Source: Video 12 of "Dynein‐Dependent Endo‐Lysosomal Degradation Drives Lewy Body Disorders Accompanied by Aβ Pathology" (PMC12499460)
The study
The authors grow primary mouse hippocampal neurons with adult hippocampal brain slices, or medium from them, taken from wild-type or 5xFAD mice (an Alzheimer's model with abundant Aβ plaques), and test how this affects the handling of added α-synuclein preformed fibrils (PFFs).

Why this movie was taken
It is the 5xFAD, two-label member of a live-imaging set in microfluidic chambers, where axons grow along narrow grooves; a matching movie uses wild-type slice medium. The neurons are in 5xFAD slice conditioned medium (for this type of experiment, slice medium mixed 1:1 with fresh neuronal medium), and fibrils are given in the axonal chamber. Red: human α-synuclein PFFs labelled with pHrodo red, dim at neutral pH and visible in acidic organelles. Green, presumably: lysotracker, labelling lysosomes (the colour key is not stated). Overlap looks yellow. Single panel, 30 frames; frame interval, scale and the direction of the cell body are not given.

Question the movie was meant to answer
Do lysosomes and fibril puncta move along the axon under this condition, how, and do the two labels travel together?

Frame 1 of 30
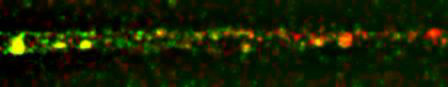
The axon, or a small bundle of axons, runs along a microfluidic groove and works as a transport line between its distal tips and a cell body out of view. Axons elsewhere take up α-synuclein fibrils by endocytosis; the carriers acidify as they mature into late endosomes and lysosomes, and dynein hauls most of them along microtubules toward the soma, where degradation is strongest, while kinesins drive outward runs. The experiment asks whether this traffic continues in medium from plaque-bearing 5xFAD slices, and whether fibrils ride inside lysosomes.

At the start, the axon is already loaded with fibril-containing acidic organelles, since pHrodo puncta line its whole visible length. Their composition differs: toward one end, large organelles carry strong pHrodo and strong lysotracker signal, so fibrils there probably sit in lysosomes, whereas toward the other end several large puncta are dominated by pHrodo. In other axons, lysosomal vesicles become more acidic from the distal axon toward the soma (PMC12776041), so the lysotracker-rich end may be the one nearer the cell body. The axon in wild-type medium shows the same grading, so it is not a mark of 5xFAD medium. Because pHrodo itself needs acid, the pHrodo-dominated puncta are probably also acidic, perhaps with a heavier fibril load, rather than neutral. The largest bodies may be swollen lysosomes or unresolved clusters. One frame cannot show which organelles are moving.

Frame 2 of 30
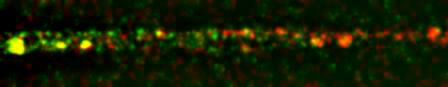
Over this first interval the axon's acidic organelles seem to split into two behaviours. The largest ones stay put: the strongly double-labelled bodies at one end and the big pHrodo-dominated ones toward the other hold their positions, with both labels still together in the double-labelled ones. Large, fibril-filled lysosomes may be docked, tethered or jammed in the narrow axon, although lysosomes in healthy axons also pause for long periods, so this alone does not show a transport defect.

The smaller puncta between them are less settled. A pHrodo punctum beside the large pHrodo-rich organelles is no longer at its earlier site, and small pHrodo spots with little lysotracker now appear in a stretch where they were weak or absent. Motor-driven carriers passing through would explain this, but so would focus drift or noise in such dim spots. None can be matched with confidence between the two frames, so direction and co-transport remain open.

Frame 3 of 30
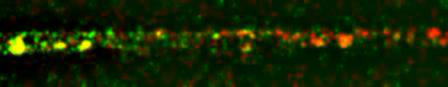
The large fibril-loaded lysosomes remain parked, and the small changes around them may be no more than flicker. In the close-up, one double-labelled organelle barely shifts and returns to the elongated outline it had at frame 1 after looking more compact at frame 2. Its extension, toward the strongly double-labelled end of the axon, is richer in lysotracker than in pHrodo. A small acidic organelle carrying little fibril could lie against it, below the resolution limit. A docked neighbour, a membrane tubule or noise would look alike, and no content mixing is visible.

Lysotracker-dominant puncta beside it also look brighter, consistent with a pool of fibril-poor lysosomes sharing the axon with the loaded ones, although the whole lysotracker image is brighter in this frame, which could account for it. In mid-axon, one double-labelled punctum fades in place while another gains signal. Among the large pHrodo-rich organelles, small pHrodo puncta are rearranged without a traceable path. Both labels therefore stay together in stationary organelles, but directed co-transport is still not shown.

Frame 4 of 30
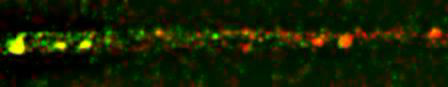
The large fibril-loaded lysosomes stay anchored through a third interval. Both labels remain together in the double-labelled bodies, and the big pHrodo-rich organelles hold their places, so stable docking or crowding looks more likely than a brief shared pause, though the time elapsed is unknown.

The small acidic organelles remain unsettled. Beside the nearest double-labelled body, one lysotracker-dominant punctum is lost and a weak pHrodo-richer spot lies close to its site, while its neighbour dims in place. The brightening I noted in frame 3 therefore has not lasted, and was probably flicker or brief passage rather than a growing lysosome pool. In mid-axon, a double-labelled punctum becomes pHrodo-dominated without moving. A fibril-poor lysosome may have left an overlapping fibril carrier, but focus or noise could do the same; loss of acidity is less likely, since pHrodo should dim too. No punctum traces a directed run, so co-transport is still unshown.

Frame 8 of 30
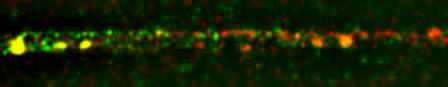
The axon keeps its large fibril-loaded organelles anchored through four more intervals, with no net travel by any double-labelled body, so the two labels share position but not yet motion. Around the largest one, the base stays fixed while a small lysotracker-rich spot sits off its tapered tip, sometimes looking separate and sometimes joined. A neighbouring lysosome or a short tubule touching it would fit, but nothing leaves or visibly fuses.

Among the pHrodo-rich organelles, lysotracker signal rises together in several, then partly falls back in the smaller ones; only the biggest stays somewhat more double-labelled. Such shared, partly reversible change suggests focus or signal fluctuation more than separate fusions. In mid-axon, a lysotracker-dominant punctum fades and returns at the same site, and a stationary pHrodo-rich punctum becomes lysotracker-richer. This weakens my frame 4 idea that a composition change marks a lysosome departing: colour changes in these dim puncta are poor evidence for traffic.

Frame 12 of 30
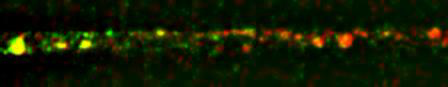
The axon still holds its large fibril-loaded lysosomes in place, and no organelle makes a clear directed run in these four intervals. Both labels stay together in the parked double-labelled bodies, so fibrils and lysosomal signal share compartments without showing shared transport.

Beside one of these bodies, the lysotracker-rich extension joins, weakens, returns and separates again around a fixed core. A small lysosome lingering nearby, jiggling at the resolution limit, or simple flicker explains this better than the docking I considered at frame 3.

Mid-axon, one stationary punctum swings from pHrodo-rich toward mixed and back, and another alternates from frame to frame. The biggest pHrodo-rich organelle also loses its extra lysotracker signal, so its distinction at frame 8 was not stable; the whole axon is dim in lysotracker at frame 12. Real pH changes should shift both acid-dependent labels, so noise or focus is likelier. Tethering, crowding or weak motor engagement could each hold the cargo. The matching axon in wild-type medium also holds nearly all its organelles in place, so parking alone cannot be blamed on 5xFAD medium.

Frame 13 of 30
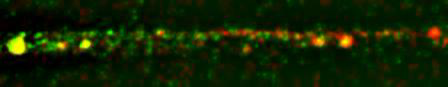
The axon keeps its large fibril-loaded lysosomes parked, and only their dim surroundings change. The largest double-labelled body holds its position with both labels together, while the tip of its taper turns from pHrodo-rich to lysotracker-rich. A lysotracker-rich spot on its other flank is lost, and several small lysotracker-rich puncta appear on the side facing mid-axon. Fibril-poor lysosomes shuffling around a stuck, fibril-filled one would produce this, but one step gives no path linking the lost spot to the new ones. A swap of labels at the tip also fits two different small organelles taking turns there, or noise, better than a single organelle changing its contents.

The biggest pHrodo-rich organelle regains lysotracker signal in place, so its loss by frame 12 was probably fluctuation and not lasting lysosomal de-acidification. In mid-axon, a double-labelled punctum dims where it sits. Fibrils and lysosomal signal still share stationary compartments, with no joint run.

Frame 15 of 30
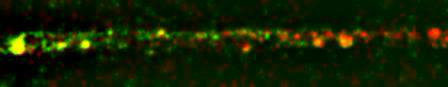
The axon's large fibril-loaded organelles remain anchored for two more intervals, while the small acidic organelles around them reshuffle. Between the two nearest double-labelled bodies, lysotracker-rich puncta change arrangement at each step without a traceable path. The smaller double-labelled body there keeps its place. A lysotracker-rich spot beside it is distinct at first and then less separable, as the body itself turns lysotracker-richer. A fibril-poor lysosome overlapping it would fit, but fusion is not shown.

Label balance also shifts in opposite directions in stationary puncta: one mid-axon punctum gains lysotracker signal, while an off-line one becomes pHrodo-dominated. This argues against one axon-wide pH or dye change and fits local overlap or noise. The biggest pHrodo-rich organelle loses the lysotracker gain noted at frame 13, so that was fluctuation.

Beside it, a small pHrodo punctum becomes distinct and then stays put, so some smaller fibril carriers may pause too. No punctum makes a joint, directed run.

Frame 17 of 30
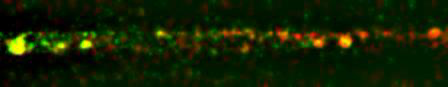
The axon keeps its large fibril-loaded organelles parked, but the biggest pHrodo-rich one is gaining lysosomal signal where it sits. Its lysotracker contrast rises at both steps, by about 40% in all, to its highest so far. Its pHrodo signal is already near the top of the display range, so a change in that label would be hidden. Nearby, toward mid-axon, a smaller stationary punctum gains pHrodo and some lysotracker. The axon as a whole does not brighten, so a local cause is likelier than focus: a lysosome fusing or docking there, or further acidification of a fibril-filled compartment. Earlier gains in this organelle reversed, so two steps do not prove a lasting change.

Between the double-labelled bodies at the other end, a lysotracker-rich punctum becomes compact and bright, then dims almost where it sits, and the smaller body beside it shifts its label balance and back without travelling. Mid-axon, two lysotracker-rich puncta are lost with no path to follow, and the off-line punctum that looked pHrodo-dominated is dim and mixed again. Such one-frame changes are probably noise or changing overlap. Joint transport remains unshown.

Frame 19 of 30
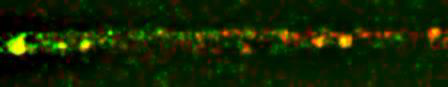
The axon still holds its large fibril-loaded organelles in place, and the biggest pHrodo-rich one keeps the lysotracker signal it gained by frame 17, dipping only slightly before recovering. The smaller punctum next along toward mid-axon also stays brighter in both labels than at frame 15. Because these gains now outlast several steps, lysosomal content or acidity is probably building up in parked fibril compartments, rather than flickering.

Elsewhere there is only a hint of local movement. Next to the mid-axon double-labelled punctum, a faint lysotracker-rich spot first touches it, then stands apart on the side toward the pHrodo-rich organelles, then can no longer be picked out. A fibril-poor lysosome slipping away would look like this, but one step is not a run, and the spot is close to the noise. The punctum itself stays put and dims in both labels, which fits focus as well as a slight loss of acidity.

The off-line punctum nearly vanishes, then returns pHrodo-rich at the same site. It is therefore probably one stationary fibril carrier whose visibility fluctuates, so its dim, mixed look at frame 17 says little about its contents. No double-labelled organelle makes a clear run.

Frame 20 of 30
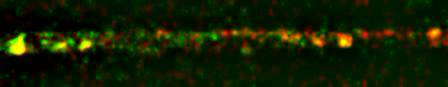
The axon's large fibril-loaded lysosomes stay docked, and the biggest pHrodo-rich organelle holds on to the lysotracker signal it has gained. Nearer the other end, a small acidic organelle may overlap a loaded one more closely. The smaller double-labelled body beside the largest lysosome had a distinct lysotracker-rich spot on the flank facing it. The two now form one slanted, elongated signal, lysotracker-rich on that flank and pHrodo-richer toward mid-axon. The uneven labels could come from a fibril-poor lysosome pressed against a fibril carrier, and not from completed fusion with mixed contents, but similar joining has reversed before and may be flicker. Lysotracker-rich spots around it are also rearranged, one now lying on its mid-axon side, but none has a traceable path.

The off-line punctum flips from pHrodo-rich to dim and lysotracker-richer at its site. Its label balance is therefore unreliable, which weakens my frame 19 reading of it as a fibril carrier whose visibility alone fluctuates. The biggest pHrodo-rich organelles remain in place, and no double-labelled organelle makes a directed run.

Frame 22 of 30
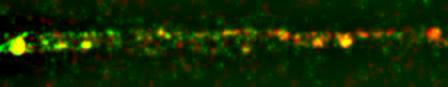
The axon keeps its large fibril-loaded organelles parked, and the biggest pHrodo-rich one now looks clearly double-labelled. Its lysotracker signal rises again and stays high over both steps while its position is unchanged. The smaller punctum next along toward mid-axon also gains in both labels. The whole lysotracker image brightens somewhat here, yet the gain in these organelles exceeds it at the first step and largely holds at the second. Fusion with lysosomes, tighter docking or continued acidification of stalled fibril compartments would fit. The pHrodo-rich organelle at the far end runs the other way for now, losing lysotracker at the first step and recovering little, while its pHrodo stays strong, which argues against de-acidification.

At the mid-axon double-labelled punctum, a lysotracker-rich extension appears on the side toward the pHrodo-rich organelles, then resolves as a nearly separate spot while the punctum stays put. The same pattern at frame 19 looked like a lysosome slipping away; its recurrence on the same side makes a small lysosome lingering there more likely. The smaller double-labelled body near the largest one keeps its lysotracker-rich flank joined to a pHrodo-richer part, which fits overlap without mixed contents. No double-labelled organelle makes a directed run.

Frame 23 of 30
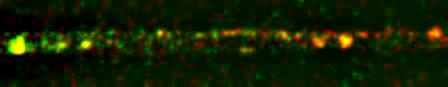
The axon's largest fibril-loaded lysosome stays anchored, while the lysotracker-rich material around it rearranges. A streak that reached from its outer flank to the edge of view is lost, and the small spot off its tapered tip dims and joins the body, whose outer flank keeps a lysotracker-rich shoulder. A fibril-poor lysosome or tubule leaving, or drawing back against the body, would fit. With no intermediate position, its direction is unknown, and fluctuation remains possible. The pHrodo-rich core does not follow, so any movement here involved lysosomal signal without the main fibril load.

In mid-axon, the double-labelled punctum stays while its lysotracker-rich neighbour is lost again, which fits the come-and-go contact at frame 22. Farther along, a short row of mixed puncta becomes a longer, pHrodo-richer line. Closely spaced carriers blurred together or a carrier moving during exposure could produce this, but one step cannot establish a run. The big pHrodo-rich organelles remain parked, so joint transport is still unshown.

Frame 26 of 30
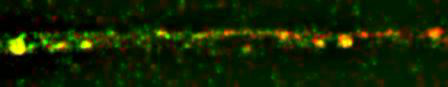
The axon keeps its large fibril-loaded lysosomes parked over these three steps, while the stationary punctum between the mid-axon row and the big pHrodo-rich organelles brightens in both labels. More fibril cargo in an acidic compartment, merging neighbours, or falling pH would each raise both; no carrier is seen to arrive along a clear path. The big pHrodo-rich organelles stay double-labelled in place.

Near the largest lysosome, a slanting lysotracker-rich streak runs up to the smaller double-labelled body for one frame. A lysotracker-rich spot then stands apart near its earlier site. A short tubule, or a lysosome moving during exposure, could draw such a streak, but so could neighbouring spots blurred together. The body ends elongated, pHrodo-richer on its mid-axon flank and lysotracker-richer on the other, so the contact left no sign of mixed contents.

The mid-axon row of mixed puncta breaks up and re-forms in place, then extends faintly toward the pHrodo-rich organelles. That makes closely spaced, mostly stationary carriers likelier than the moving carrier I allowed at frame 23. The mid-axon double-labelled punctum regains its lysotracker-rich neighbour on the same side, again favouring a lingering lysosome. No double-labelled organelle makes a directed run.

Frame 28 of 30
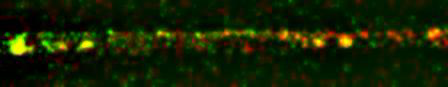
The axon's large fibril-loaded lysosomes stay parked, and a fibril-poor lysosome beside the smaller double-labelled body now looks like a resident too. This lysotracker-rich spot, on the side facing the largest lysosome, holds almost the same site through both steps, then brightens and extends as a slanting streak toward the body's lower edge. The similar streak in the frame 26 interval was therefore less likely a lysosome in transit; neighbouring organelles intermittently blurring together, or a short tubule from a docked lysosome, fits the recurrence better. The body itself becomes compact and lysotracker-richer, then pHrodo-richer again, so the contact still gives no sign of mixed contents.

In mid-axon, the lysotracker-rich neighbour of the double-labelled punctum becomes distinct, then merges and dims on its usual side, again fitting a lingering partner. The off-line punctum fades and returns pHrodo-dominated, another unreliable swing in label balance. The pHrodo-rich organelles hold their places, and no double-labelled organelle makes a directed run.

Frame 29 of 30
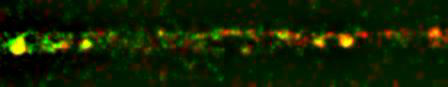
The axon's fibril-loaded lysosomes remain docked, and one of them loses most of a lysotracker-rich contact. The double-labelled body nearest mid-axon had tapered toward its smaller neighbour. It is now compact, with only a short lysotracker-rich stub on that side, while its double-labelled core stays put. A docked fibril-poor lysosome settling against it, or a short tubule drawing back, would fit, but nothing is seen crossing to the neighbour, and a change in focus could also shorten a dim tail.

The smaller neighbour again shows its two-part make-up, lysotracker-rich toward the largest lysosome and pHrodo-rich toward mid-axon. The return of this same polarity supports two adjoining organelles with unmixed contents.

Farther along, one stationary punctum turns lysotracker-richer while a large double-labelled organelle turns pHrodo-richer, so no axon-wide pH change is needed. The off-line punctum reverts from pHrodo-dominated to mixed, as unreliable as before. No double-labelled organelle makes a directed run.

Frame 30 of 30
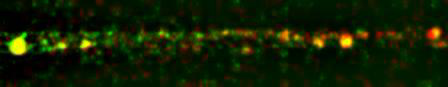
The axon ends the movie with its large fibril-loaded organelles still docked, while smaller acidic organelles change in place. In the mid-axon row, a pHrodo-rich punctum becomes compact and double-labelled at the same site as its lysotracker-rich neighbour dims. A fibril-poor lysosome drawing onto a fibril carrier would look like this, but no path links them, and similar swings have reversed before. The smaller body near the largest lysosome loses its two-part look and becomes evenly double-labelled. Closer overlap or fusion could do this, so the polarity I stressed at frame 29 is weaker evidence for unmixed contents.

The lasting change is in the pHrodo-rich organelles: the biggest has about twice its starting lysotracker contrast, and several neighbours have also gained, all without travelling. Rising acidity or lysosome fusion in place would explain this, and the surrounding axon did not brighten. Fibrils and lysosomal signal thus share parked organelles, and none makes a clear directed run together; dim or brief transport may have been missed. The axon in wild-type medium is also mostly parked, so this stasis cannot by itself be blamed on 5xFAD medium.

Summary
Axons take up fibrils into endosomes that acidify and mature into lysosomes; in other work, dynein carries most of these toward the soma while kinesins drive outward runs. This axon, or small bundle, is already loaded at frame 1: pHrodo puncta line it, with large double-labelled organelles toward one end and pHrodo-dominated ones toward the other. From frame 1 to frame 30 the large organelles keep their places, apart from a slow shift of about one pixel shared by the field.

The main lasting change happens inside parked organelles. The biggest pHrodo-rich one roughly doubles its lysotracker contrast, with its signal staying above all its early values from frame 17 on, and it ends clearly double-labelled. Its nearest large neighbour, the organelle at the far end and a smaller punctum toward mid-axon gain lysotracker too. The axon around them does not brighten, so focus or dye loading throughout the axon is unlikely.

Most other changes are in dim puncta, where label balance swings and reverses with almost no persistence from one frame to the next, as noise would. A few lysotracker-rich spots do recur at fixed sites beside parked carriers, probably fibril-poor lysosomes lingering there or short tubules. The mid-axon row lengthens at frame 23, then breaks up and re-forms in place by frame 26.

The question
The movie answers this partly. Fibrils and lysotracker clearly share organelles, and the sharing increases in the pHrodo-rich ones. Those organelles are parked, so shared position is shown but shared travel is not. The best candidate for joint movement is a small double-labelled punctum that may edge toward the pHrodo-rich end by less than its own width between frames 15 and 19; it is too weak in either label alone to count as a run. Dim carriers would be missed, since only bright simulated runs could be recovered reliably. The matching wild-type axon is also mostly parked, though one small double-labelled organelle there moves about 10 pixels with both labels between frames 21 and 24. One axon per condition cannot show an effect of 5xFAD medium, and soma direction and speed remain unknown.

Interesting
1. Several pHrodo-rich organelles gain lysotracker without moving, and the comparable pHrodo-rich organelles in the wild-type match do not clearly do so. Fibril compartments may be acidifying further or fusing with lysosomes in place. Confidence is high for the gain and low for its cause or for a link to 5xFAD; the biggest one's pHrodo is clipped by the display, so changes in its pHrodo cannot be read. Ratiometric pH, cathepsin-activity probes and a content-mixing assay would test this.

2. Label composition is graded along the axon, and the wild-type axon shows the same grading, so it is not specific to 5xFAD. Lysosomal vesicles elsewhere acidify from distal axon toward soma (PMC12776041), so the lysotracker-rich end may face the soma. Confidence is high for the pattern and low for its cause. LAMP1 and a known soma direction would help.

3. Large acidic fibril-loaded organelles stay fixed, so immobility does not require lost acidity. They may be too large, tethered or weakly engaged by motors. Elsewhere, Aβ oligomers lower the fraction of moving lysosomes (PMC9118757) and impair dynein recruitment to amphisomes (PMC5235353), but parking in the wild-type match means neither can be inferred here. Confidence is high for immobility and low for mechanism. Fibril-free controls, more axons and motor-recruitment assays would help.

